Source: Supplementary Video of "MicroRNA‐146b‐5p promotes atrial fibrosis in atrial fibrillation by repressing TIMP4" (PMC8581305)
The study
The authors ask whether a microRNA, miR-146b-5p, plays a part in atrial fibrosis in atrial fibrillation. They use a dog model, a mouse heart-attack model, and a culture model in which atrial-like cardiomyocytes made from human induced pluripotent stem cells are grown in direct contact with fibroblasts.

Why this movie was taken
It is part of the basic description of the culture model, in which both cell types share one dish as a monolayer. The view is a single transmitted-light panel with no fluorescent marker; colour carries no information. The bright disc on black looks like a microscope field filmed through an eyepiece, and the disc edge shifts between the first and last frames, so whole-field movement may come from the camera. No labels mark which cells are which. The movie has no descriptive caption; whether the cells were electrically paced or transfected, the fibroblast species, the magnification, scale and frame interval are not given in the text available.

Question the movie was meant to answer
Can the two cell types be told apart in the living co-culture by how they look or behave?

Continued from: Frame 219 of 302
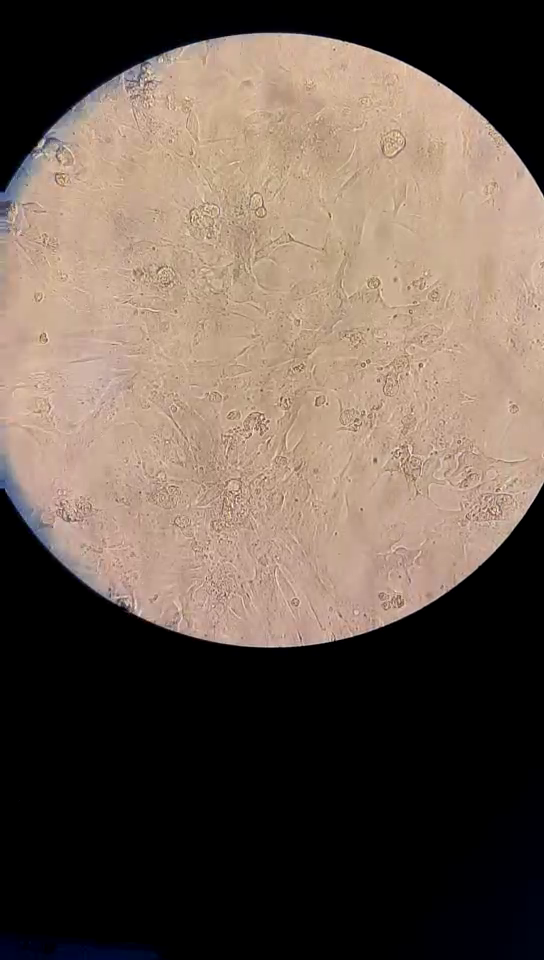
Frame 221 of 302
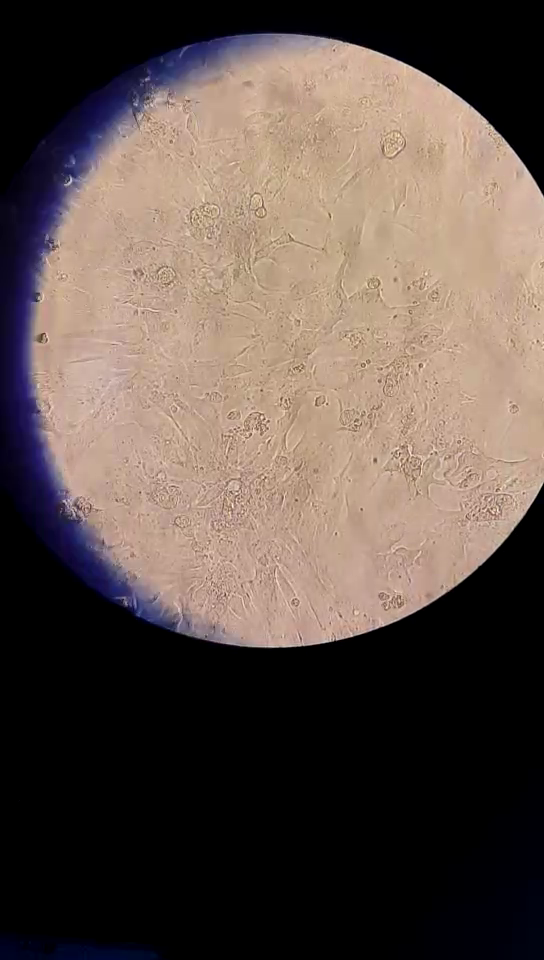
The cardiomyocytes are relaxed between beats, so the lobed granular cluster, the paired rounded cells, the round granular cell nearby and the branched cell's process all keep their outlines and spacing. These frames come about 14 to 15 after the last beat began, within the usual gap of about 17, so the stillness is the ordinary resting phase and says nothing new about cell identity.

Rounded cells at the margin darken as the shadow sweeps inward, and one already inside it shows only a bright crescent on one side, while all of them stay in place. A one-sided crescent is what a thick, lens-like cell body gives under oblique light, so it supports the refraction reading and indicates neither contraction nor cell death.

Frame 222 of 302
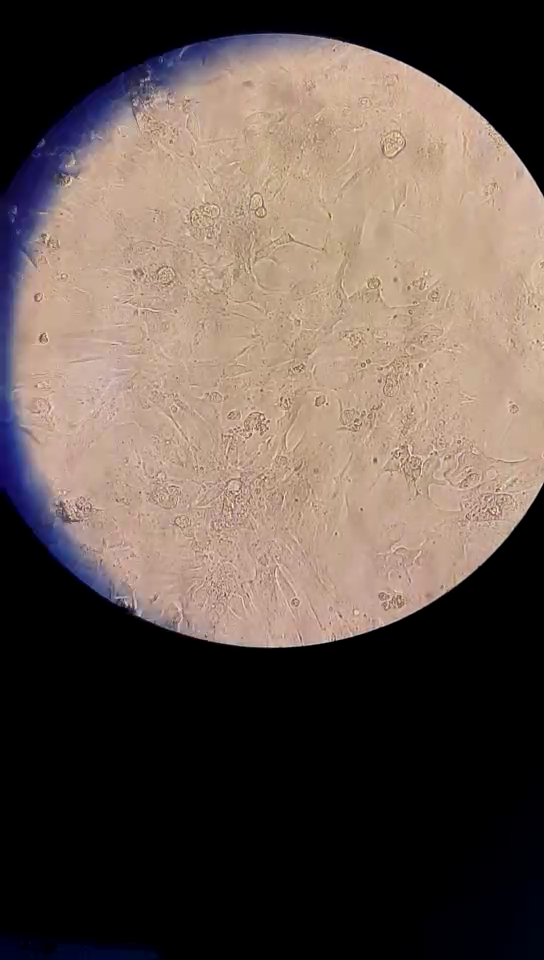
The cardiomyocytes remain at rest from one frame to the next, about 16 frames after the last beat began. The arched granular cluster, the clump with converging processes and the slender cells between them keep their relaxed spacing. A single frame step in this phase adds nothing to what the beats have shown about the cell types.

As the shadow draws back, the two small rounded cells at the margin lose their heavy dark shading but stay in place, which again fits refraction rather than a change in the cells. Beside them, a pale, granular, spread cell and a thin, straight process become clearer, so the attached layer continues past the rounded cells. The process is fibroblast-like in form, but its identity remains unproven.

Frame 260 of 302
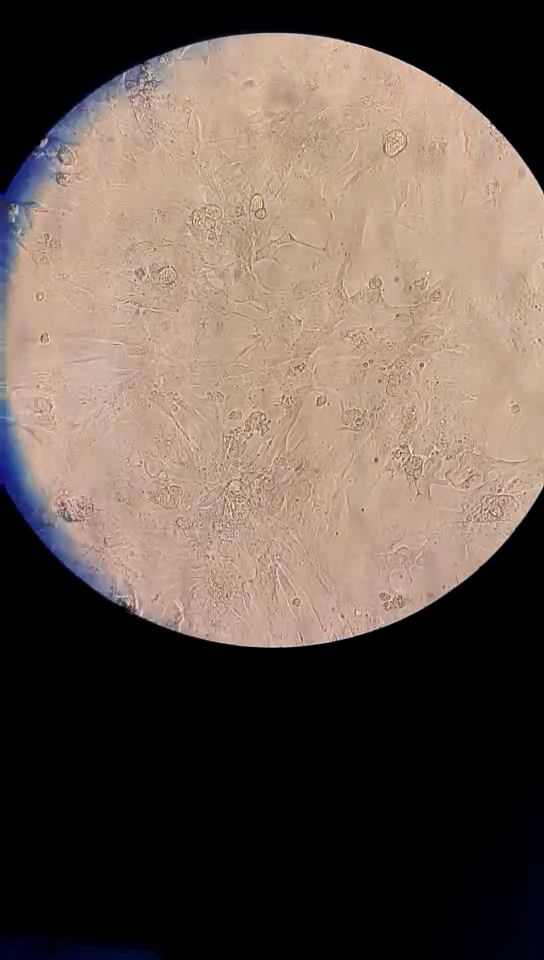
The cardiomyocytes beat three times, starting near frames 223, 240 and 257, and the sheet is close to full shortening at frame 260. The intervals are back to about 17 frames, so the uneven stretch was temporary. The lobed granular cluster and the paired rounded cells shift toward the streaked tissue with every beat, the round granular cell follows late and only slightly, and the branched cell is tugged by a smaller amount. Their unequal, differently timed movements are not a shared camera shift.

The lobed cluster and paired cells repeat almost the same path each time, which suggests stable attachments and a constant order of activation. A regular rhythm fits either spontaneous pacemaking or pacing, and nothing in view separates them.

The marginal cells lose their shading while the shadow is withdrawn and regain it when it returns. In even light, the large oval cell, its rounded neighbour and the fine processes near them look pale and intact, but those processes are fibroblast-like only in form.

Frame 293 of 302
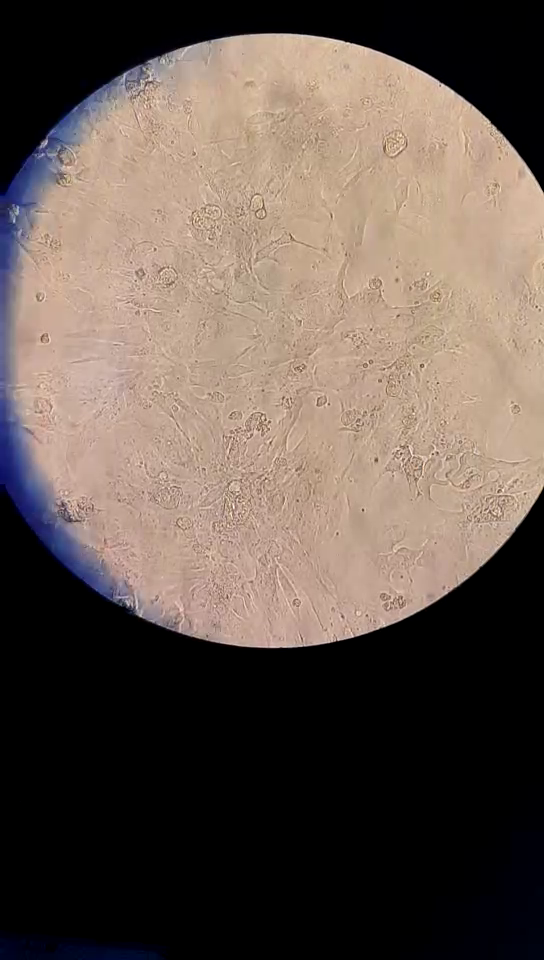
The cardiomyocytes relax from one beat, complete another that starts near frame 275, and begin a further one just before frame 293. The lobed granular cluster and the paired rounded cells are again pulled toward the streaked tissue and released, and the branched cell follows slightly. The contraction spacing is still about 17 to 18 frames.

The fan of fine streaks and granules near the margin moves with each beat, and its tissue draws together on the side away from the rim. A thin, flat area that looks like a spread fibroblast is therefore either contracting or being pulled by cells that are, so its streaked form is not evidence of steady fibroblast tension. Calling the granular clusters "probable" cardiomyocytes at the start was too simple: the lobed one deforms with the beat, while the branched one near the rim hardly moves. Movement identifies contracting areas better than shape does, but a calcium or sarcomere marker would be needed to assign single cells.

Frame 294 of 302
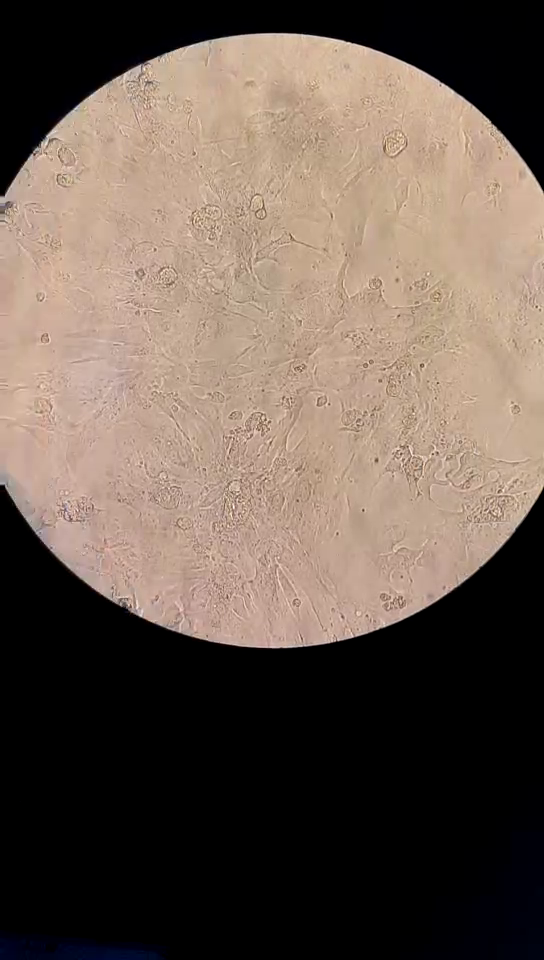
The cardiomyocytes are in the shortening phase of a beat that began about two frames earlier, and the sheet pulls in a little further in this single step. The change is small, but its direction matches earlier beats, with tissue drawing toward the clump with converging processes and toward the streaked tissue beside the lobed cluster.

As the shadow withdraws, the granular clump near the rim loses its heavy dark side and shows many small grains within the same outline. No cell could round up, flatten or lyse and leave its borders unchanged this quickly, so the lighting explanation holds. The fine, nearly parallel streaks beside the fan-shaped area now continue toward the margin, so thin, attached cells or processes probably extend there. Aligned fibroblasts would look like this, but so could flat cardiomyocytes.

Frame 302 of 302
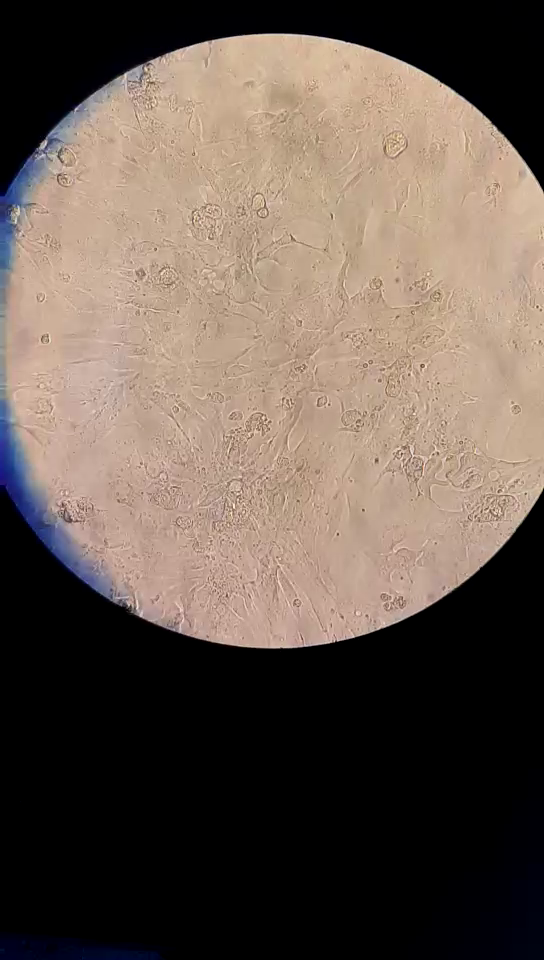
The cardiomyocytes finish a last beat, which peaks near frame 296 and relaxes by the final frame. The tissue around the clump with converging processes and beside the lobed cluster is released as before. The granular clump near the rim darkens as the shadow returns, again a lighting effect.

In all, the sheet beat 18 times, on average every 16 to 17 frames. At ordinary video rate, still a guess, that is about 108 beats per minute over ten seconds. The co-culture therefore contains working, well-synchronised cardiomyocytes, and behaviour does separate contracting areas from areas that hardly move. It does not label each cell, because fibroblasts attached to beating neighbours are carried along, and a resting or weak cardiomyocyte can be still. Neither slender nor granular form matches the contracting areas neatly. Nothing here reports miR-146b-5p or fibrosis.

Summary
The culture pairs human iPSC-derived atrial-like cardiomyocytes with fibroblasts in one attached layer. Cardiomyocytes generally shorten in brief, calcium-triggered pulses and pass excitation through gap junctions. Fibroblasts hold steadier actomyosin tension, remodel matrix, and can be pulled by beating neighbours or weakly coupled to them.

In this movie the layer beats throughout. Eighteen contractions start between frames 9 and 293, on average 16 to 17 frames apart. If filmed at ordinary video rate, which is a guess, that is about 108 per minute, with each contraction lasting about 0.2 seconds at half height. The movements are small: the lobed granular cluster shifts by about a twentieth of its length and is itself shortened by a few percent, then recoils. Several separate sites pull tissue inward within about one frame of each other, as expected of electrically coupled cardiomyocytes. The rhythm is regular to frame 127, quickens and becomes uneven between frames 127 and 206 (intervals of 13 to 21 frames), then steadies. Two slow, even magnifications of the field (near frames 43 and 159) come from the camera, and shading of rounded cells near the rim follows the moving shadow. Crawling and matrix remodelling are too slow to judge here.

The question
Partly, and better by behaviour than by look. Contracting areas can be told from areas that hardly move: compare rest and shortening at frames 8 and 12, 140 and 143, or 204 and 210 at the lobed cluster and paired rounded cells, against the nearly still branched granular cluster near the rim. Tissue converging on a centre, as around the granular clump with slender processes, marks cardiomyocytes pulling there. Single cells are not identified, because attached fibroblasts are carried along and weak cardiomyocytes may be still. Shape is a poor guide: slender and streaked areas take part in the beat, the paired rounded cells are carried almost as one unit, and one granular group is nearly motionless. Sarcomere and fibroblast markers on the same field would settle it.

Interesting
First, the strongest shortening lies in or beside flat, streaked tissue as well as at granular clusters (frames 9–302). Thin cardiomyocytes may be doing the pulling while rounded cells ride on top, or fibroblasts may pass on the force of clustered cardiomyocytes. I am confident of the inward movement, not of which cells generate it. Troponin and vimentin staining after filming, with calcium imaging, would test it.

Second, the round granular cell near the lobed cluster makes its main movement about five frames after shortening starts, and the large round cell with a compartmented interior moves toward its neighbours about three frames late. Late drag on loosely attached cells, unequal release of opposing groups, or delayed conduction through fibroblast-rich tissue could explain this. The delay is clear; the cause is speculative. Voltage mapping with connexin-43 staining and gap-junction blockade would separate electrical from mechanical delay.

Third, the uneven stretch ends with a short interval and then a long pause (frames 172–206). It could be a premature impulse resetting the pacemaker, or normal variability. Contraction length stays nearly constant, which weighs against simple steady frame loss. Longer recordings with known frame times, with and without fibroblasts, would show whether the partner cells disturb rhythm.

